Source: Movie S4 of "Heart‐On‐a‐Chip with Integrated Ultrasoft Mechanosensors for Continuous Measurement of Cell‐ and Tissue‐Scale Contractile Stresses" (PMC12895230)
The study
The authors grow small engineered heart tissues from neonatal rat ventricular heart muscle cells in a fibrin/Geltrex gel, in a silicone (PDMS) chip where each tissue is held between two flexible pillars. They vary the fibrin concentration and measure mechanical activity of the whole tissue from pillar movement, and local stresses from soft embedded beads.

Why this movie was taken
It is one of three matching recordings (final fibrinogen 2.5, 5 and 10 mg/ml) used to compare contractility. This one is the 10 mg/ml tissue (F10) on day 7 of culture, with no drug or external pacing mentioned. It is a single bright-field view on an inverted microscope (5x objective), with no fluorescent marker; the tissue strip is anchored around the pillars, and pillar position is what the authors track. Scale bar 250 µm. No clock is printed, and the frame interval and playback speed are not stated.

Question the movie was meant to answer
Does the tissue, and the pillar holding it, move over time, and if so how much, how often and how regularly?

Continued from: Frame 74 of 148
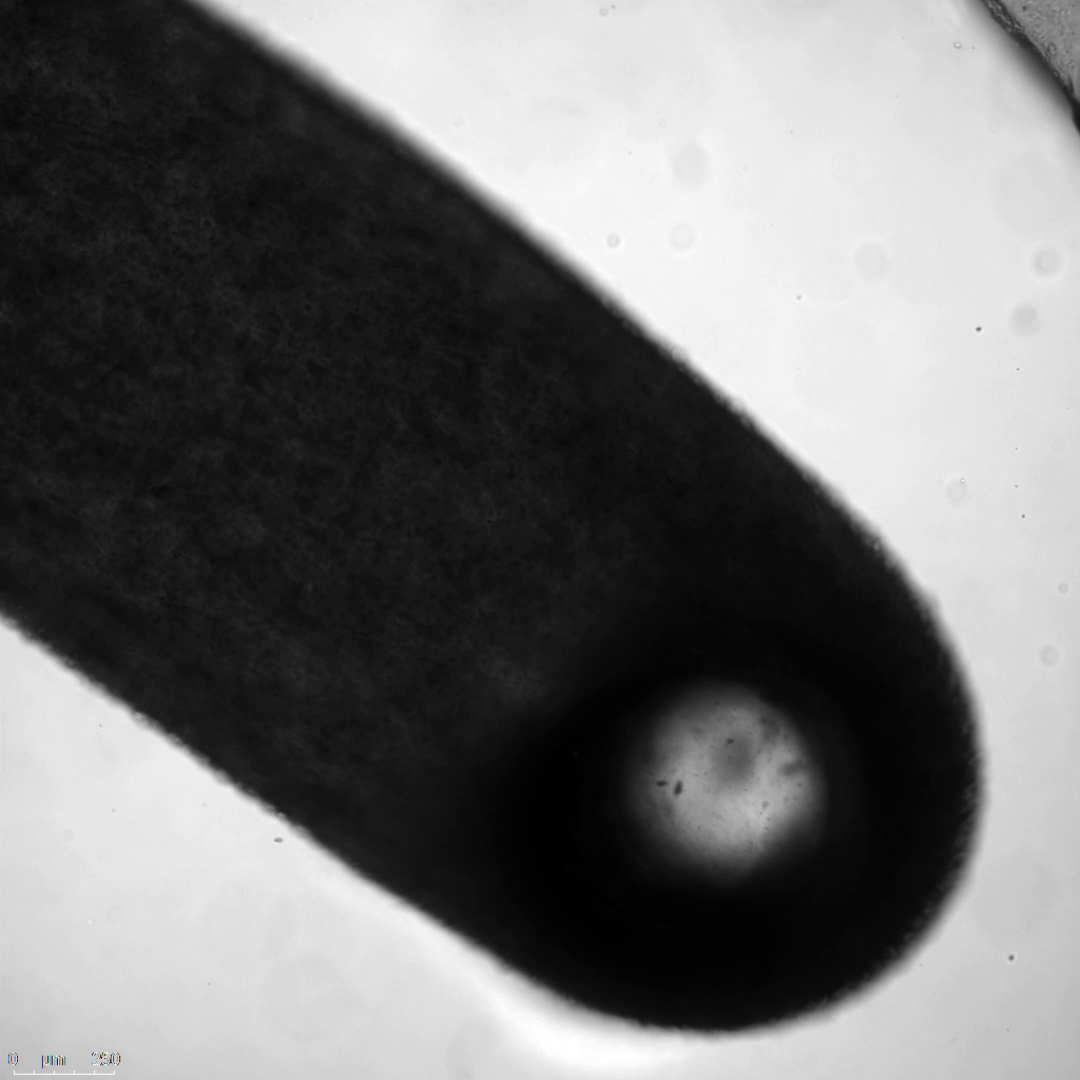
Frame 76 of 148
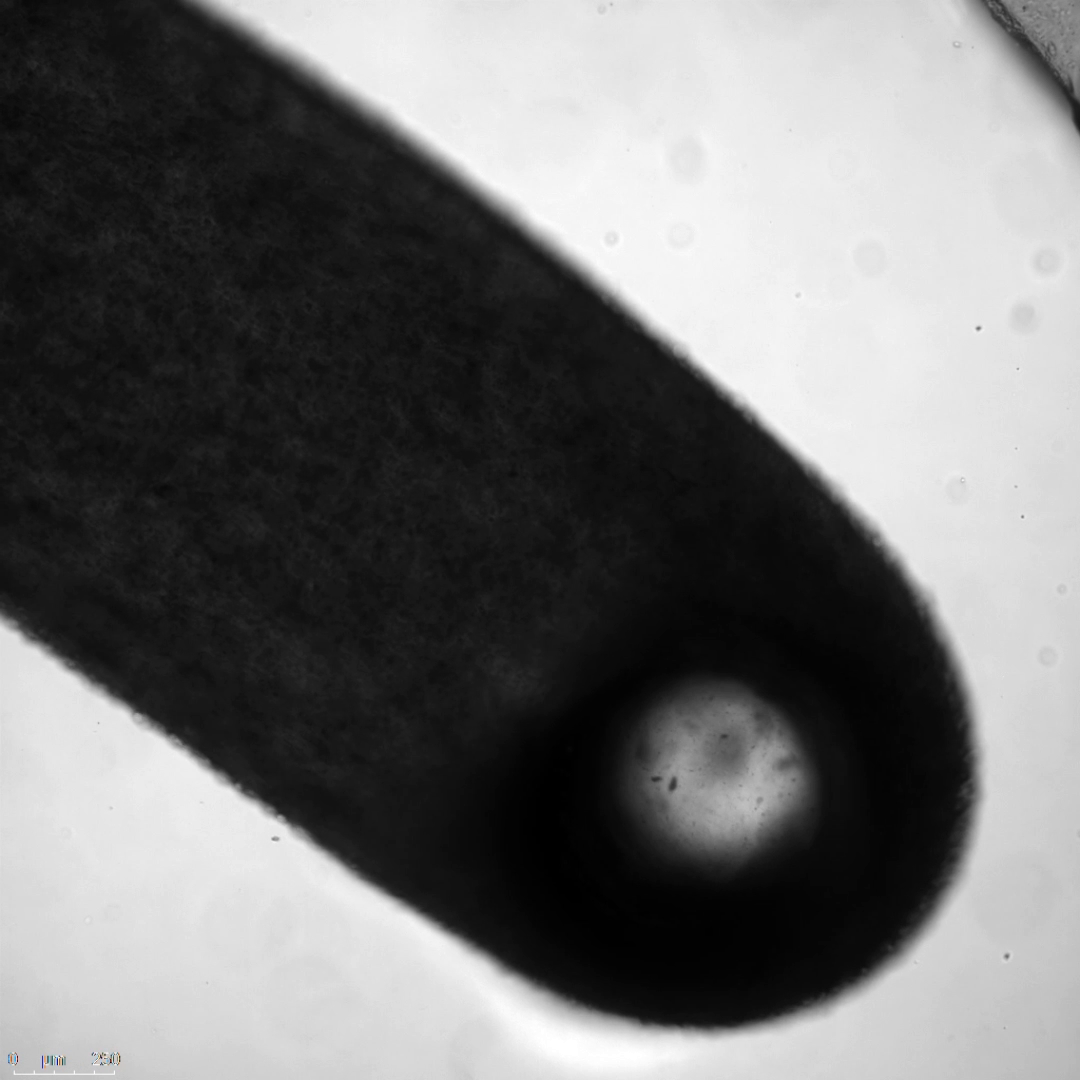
The heart muscle cells keep shortening in their fourth contraction, confirming that the pull since frame 72 is a real beat. They draw the pillar roughly another 18 µm toward the middle of the strip, nearly two-thirds of it in the first frame step. The tissue end follows while the chip wall stays fixed. This slowing closely resembles the third beat at the same stage, probably as active tension approaches the resistance of the bent pillar and stretched fibrin.

The pillar is now about 35 µm from rest, already within about 1 µm of all three earlier peaks. The bend is thus much the same after a short gap and after long ones. One reading is that each beat recruits the whole strip and reaches a similar tension; another is that the stiffening load of pillar and dense fibrin narrows differences between beats. No reversal is visible, so the peak may still lie ahead.

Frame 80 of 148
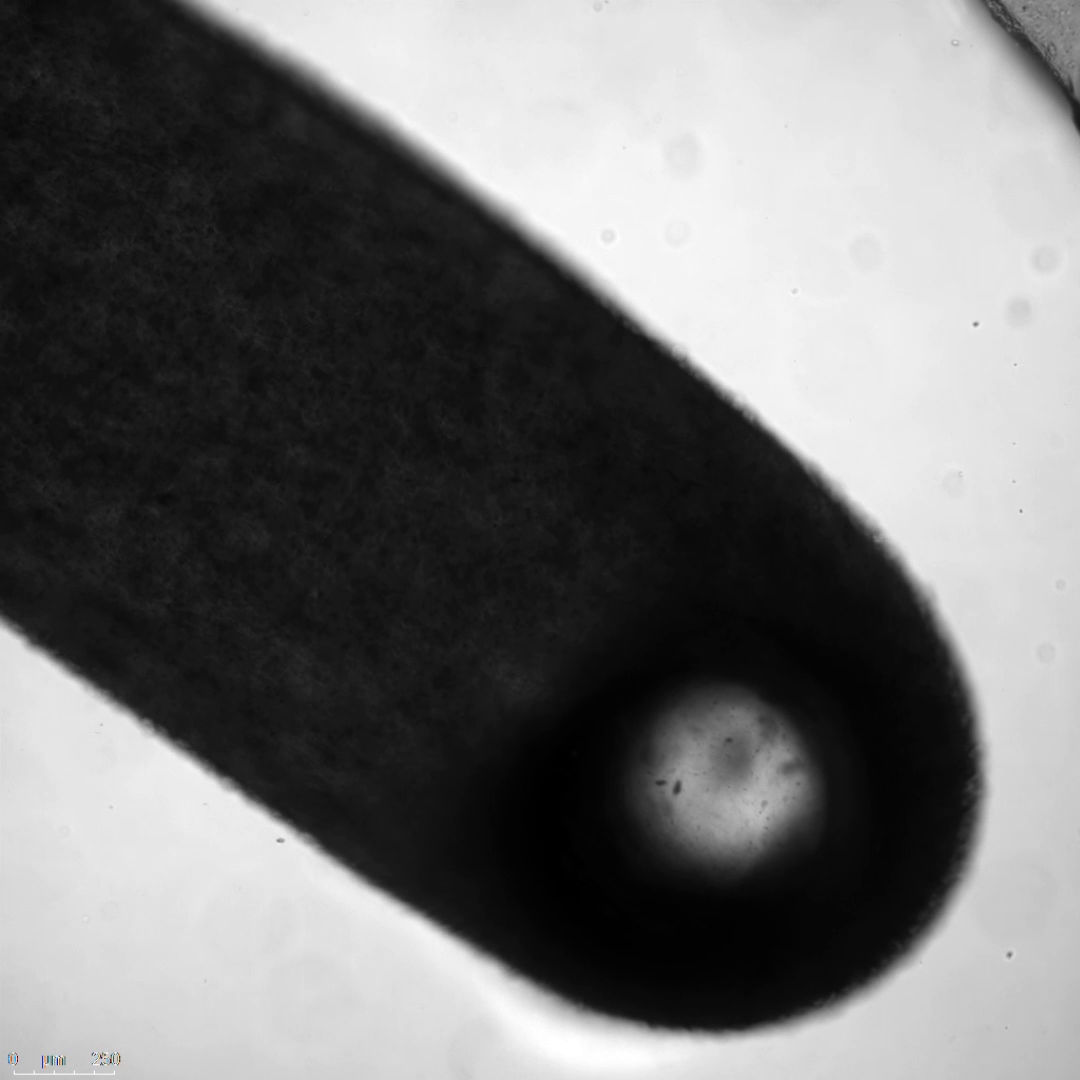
The heart muscle cells reach the peak of their fourth contraction and begin to relax. The pillar does not measurably move through frame 78, then springs back outward about 16 µm by frame 80, with the larger share in the last step. The tissue end follows while the chip wall stays fixed. As before, this return fits falling cytosolic calcium letting cross-bridges detach until the pillar can re-stretch the cells. The body of the strip is again back near its resting position by frame 80, while the pillar is still about half pulled.

The peak, about 35 µm from rest, matches the three earlier ones within 1-2 µm, so the tissue has generated nearly constant peak tension over the four beats.

The third and fourth peaks lie about 22-23 frames apart, against 23 before that and 12 for the early beat. These near-equal intervals give no sign of gradual slowing. They fit a pacemaking site that the early second beat reset, after which it resumed its usual interval, although two intervals cannot prove this and the site is not visible.

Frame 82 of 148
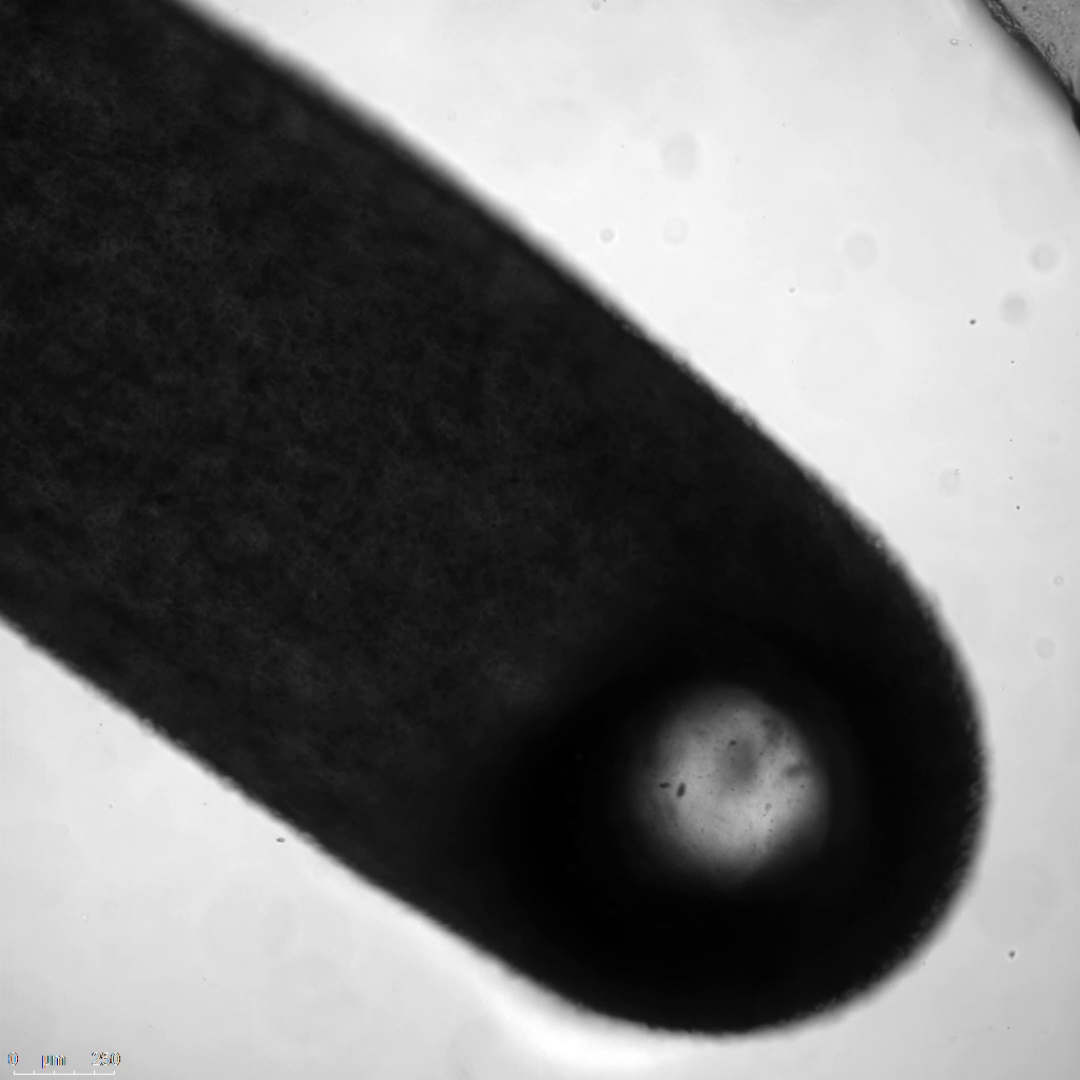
The heart muscle cells have largely relaxed from the fourth beat, and the pillar's restoring force has re-stretched them most of the way to rest length. The pillar moves roughly another 12 µm outward, somewhat more in the first frame step than in the second. That leaves it about 6 µm short of where this beat began, while the tissue end follows and the chip wall stays fixed. The slowing fits a straightening pillar with less elastic force, working against a little remaining cross-bridge tension and viscous drag from the dense fibrin. Cytosolic calcium has probably fallen most of the way by now, though it is not visible here.

This slow tail arrives about four to five frames after the peak, as in the earlier beats. Relaxation timing therefore still looks similar from beat to beat, supporting the view that the irregularity lies mainly in when the tissue is excited. Full return to rest and the next onset remain to be seen.

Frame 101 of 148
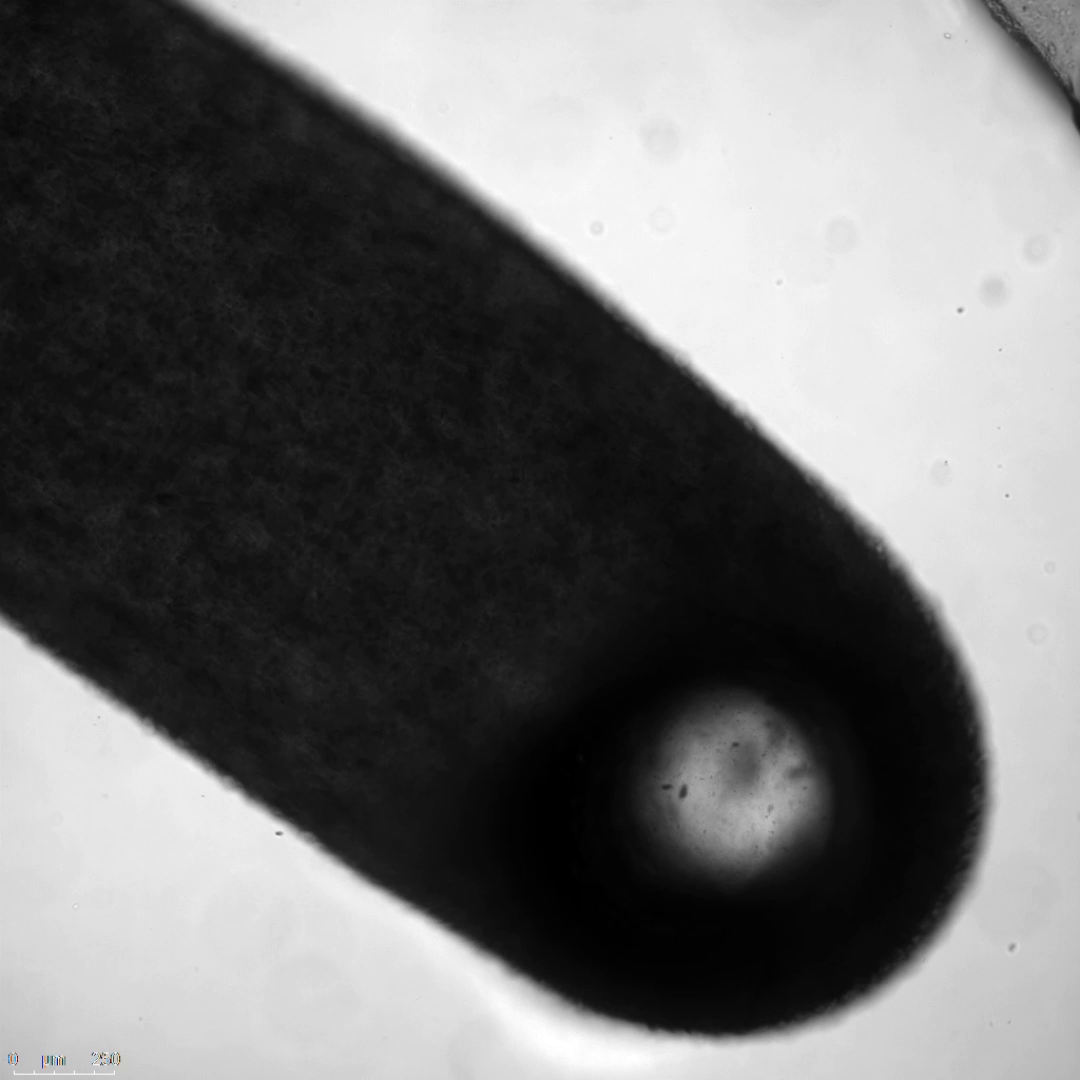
The heart muscle cells finish relaxing from the fourth beat and then stay at rest, with no fifth contraction yet. The pillar recoils about 7 µm outward, more than half of it by frame 85. The rest is an ever slower creep that passes the earlier resting position near frame 91 and gains less than 1 µm beyond it by frame 101, while the tissue end stays with it. The cells have thus regained their earlier rest length, again supporting reversible shortening; the slow end of the creep is probably viscous recovery of the dense fibrin or the last decay of tension.

This pause is already longer than the previous intervals. About 29 frames have passed since the fourth onset, and a beat at the recent spacing of 22-23 frames should have been visible by now. A stable pacemaking site that simply resumed after an early beat no longer explains everything. Probable causes include slower diastolic depolarization in spontaneously active cells, or failed spread from a pacemaking site, but neither is visible. The quiet pillar shows no partial contraction at this scale.

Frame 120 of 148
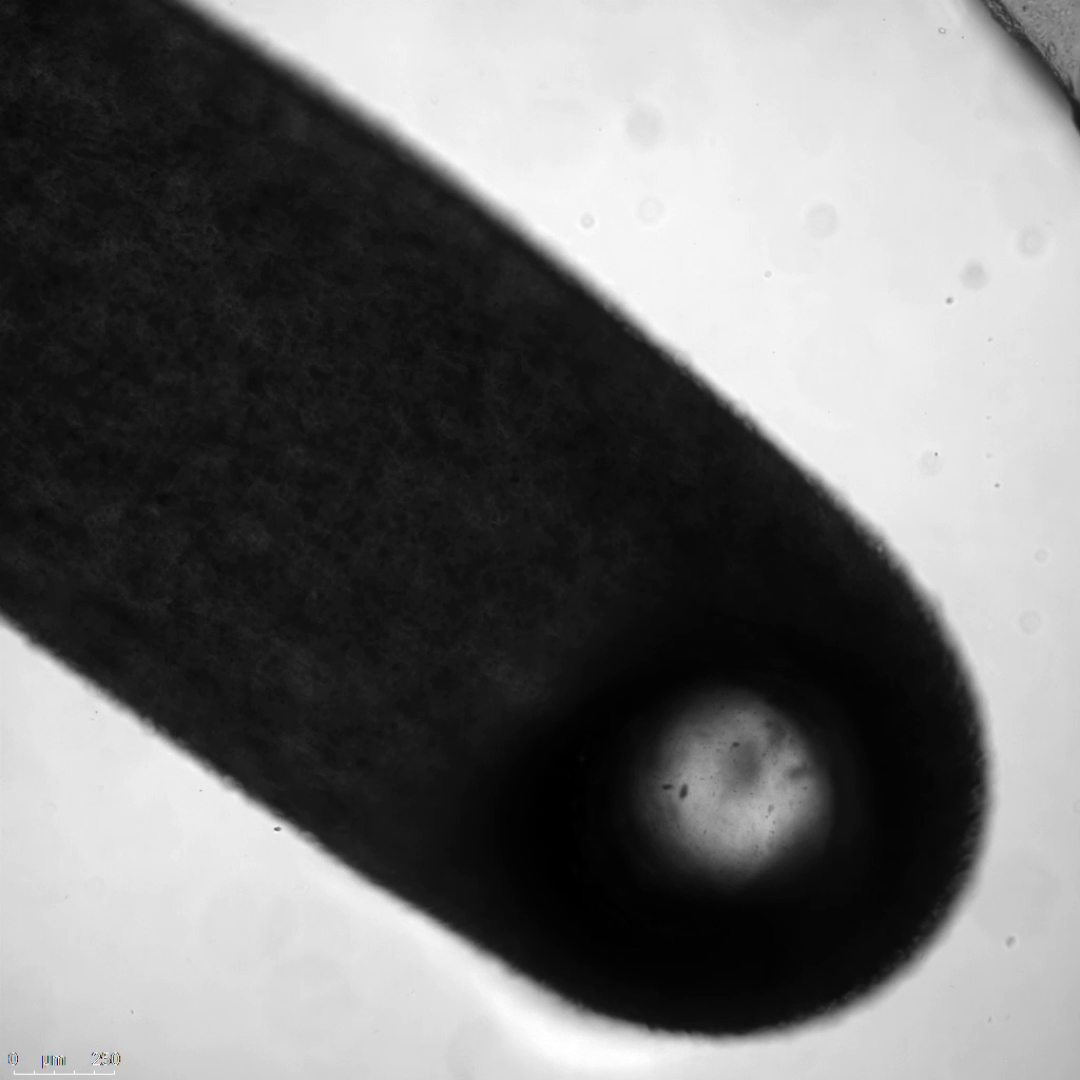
The heart muscle cells remain at rest and start no fifth contraction. The pillar and tissue end hold position to within about 1 µm, and a beat like the earlier ones, which displaced the pillar for more than ten frames, would have been seen. The steady rest length suggests constant resting tension balanced by the pillar, with little further creep of the fibrin.

About 48 frames have now passed since the fourth onset, twice the longest earlier interval. The intervals before it did not lengthen steadily, so a cluster of beats followed by a pause fits better than gradual slowing. In other fibrin tissues made from neonatal rat heart cells, bursts of beats alternating with inactive periods are the usual spontaneous pattern (PMC4160570), though those bursts contained many more beats. Probable causes here are suppressed spontaneous depolarization after repeated firing, or impulses that fail to spread from the pacemaking cells. Four equal peaks make contractile fatigue a less likely cause, but excitation is not visible.

Particles keep drifting along the resting strip, confirming a background flow in the medium that does not depend on each twitch.

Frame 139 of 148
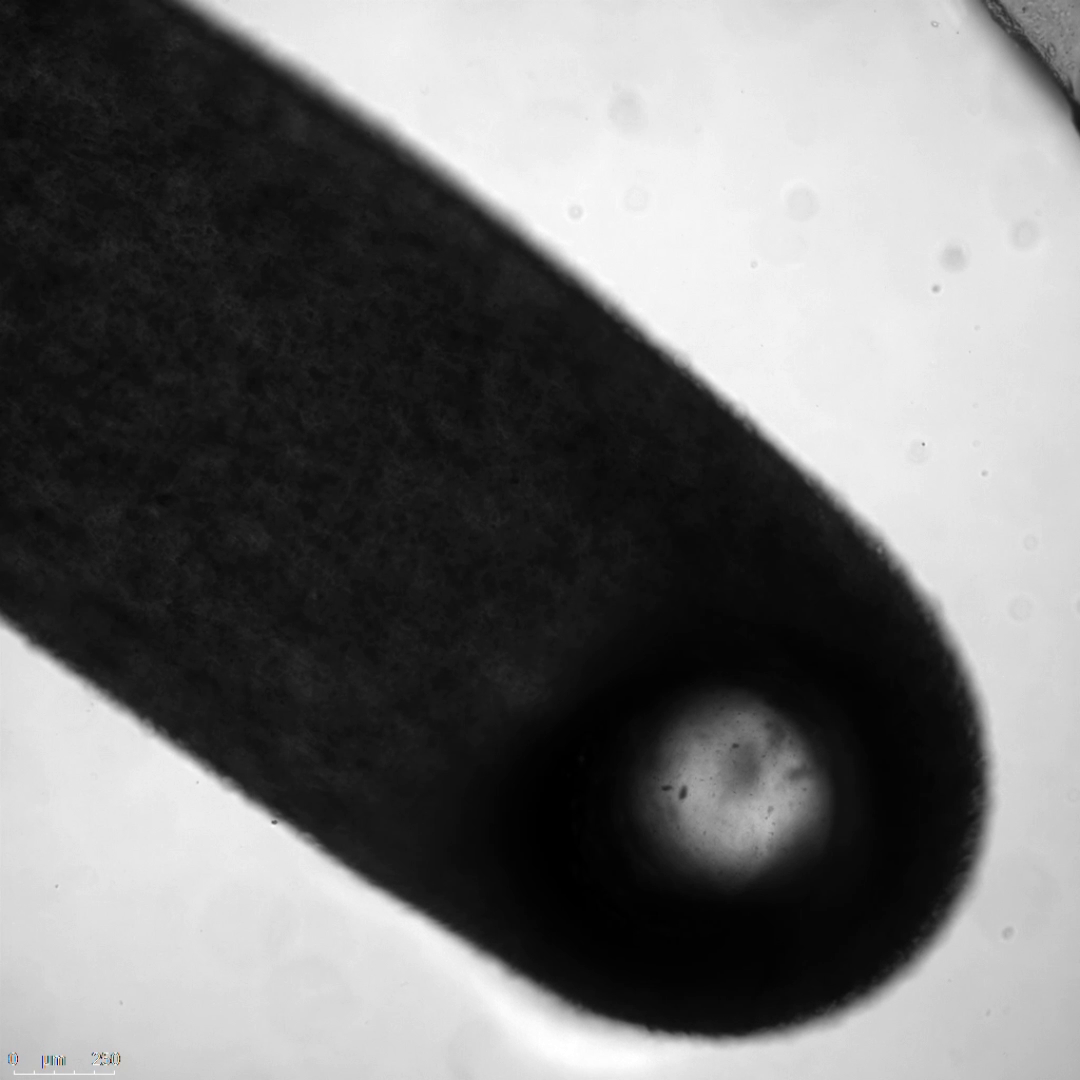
The heart muscle cells stay at rest, and the tissue still starts no fifth contraction. The pillar and rounded tissue end hold position within about 3 µm through frame 139. The chip wall also shifts by 2-3 µm here, so none of this small movement need come from the tissue, and resting tension and the pillar's elastic pull remain balanced, with no measurable compaction or creep of the dense fibrin.

About 67 frames have now passed since the fourth onset, nearly three times the longest earlier interval. This strengthens the reading of a burst of beats followed by a long pause, although one burst cannot show whether the pattern repeats. The pacemaking cells have probably fallen silent, or their impulses fail to reach the rest of the strip; beats confined to a few cells might not move the pillar enough to register. Lasting stiffening is an unlikely cause, because the tissue returned to its rest length after the fourth strong beat.

Suspended particles keep drifting while the strip is still, so their motion should not be read as contraction.

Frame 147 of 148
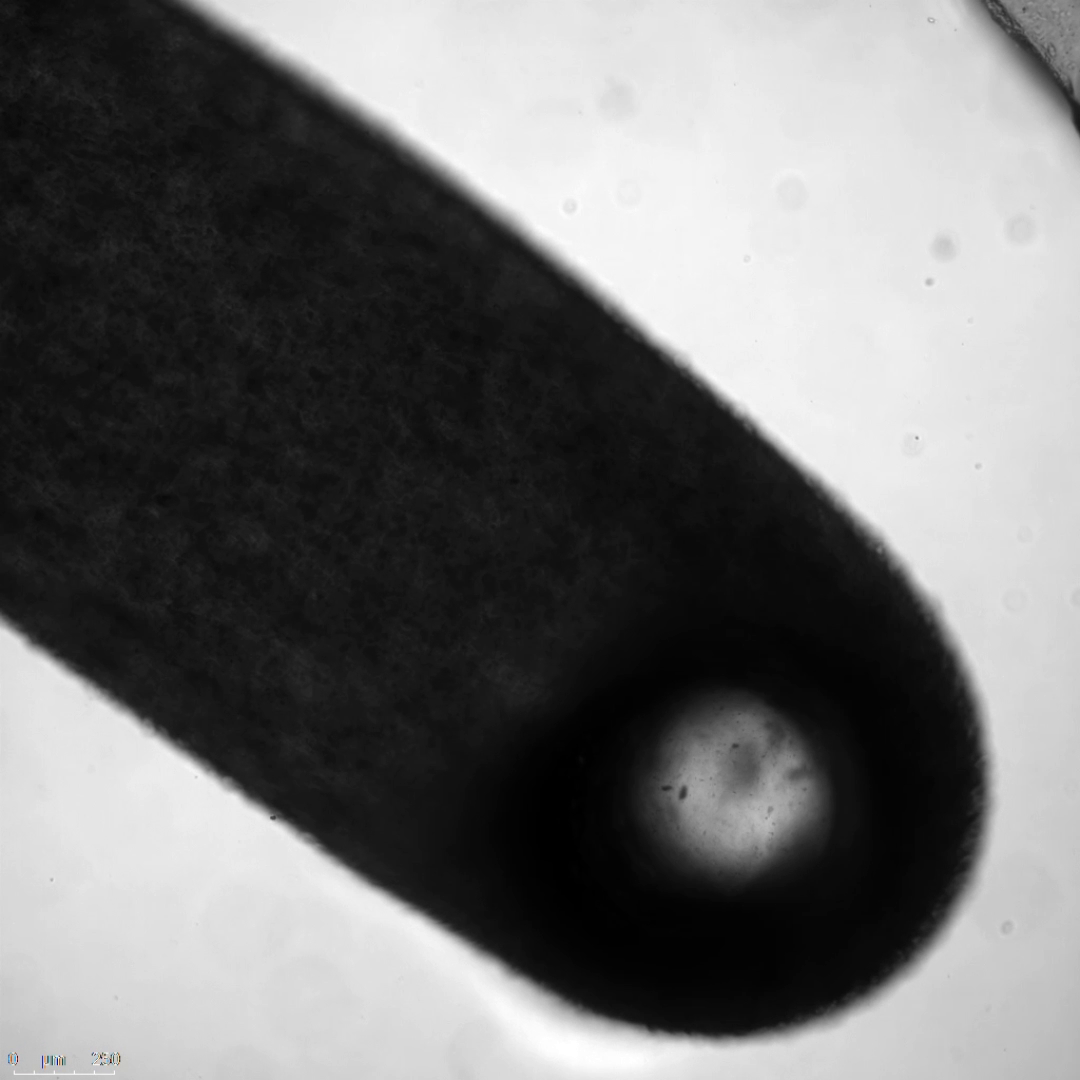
The heart muscle cells stay at rest to the end of the recording, with the pillar and rounded tissue end unmoved within error through frame 147. The silence since the fourth onset now spans about 75 frames, more than three times the longest earlier interval. Resting tension still balances the pillar, and the strip neither compacts nor slips measurably, while particles drifting along its flank again reflect flow in the medium.

Overall, the dense-fibrin tissue pulled its pillar in four coordinated, reversible twitches, then paused. Three carried it about 35 µm from rest. The early second one moved it only 30 µm because it began before relaxation was complete, yet reached the same peak position. The equal peaks and recovered rest length suggest that the contractile machinery remained sound and that initiation or spread of excitation probably failed. A calcium or voltage signal would be needed to tell silent pacemaking cells from blocked impulses. One burst cannot show whether this pattern repeats, or whether the fibrin concentration causes it.

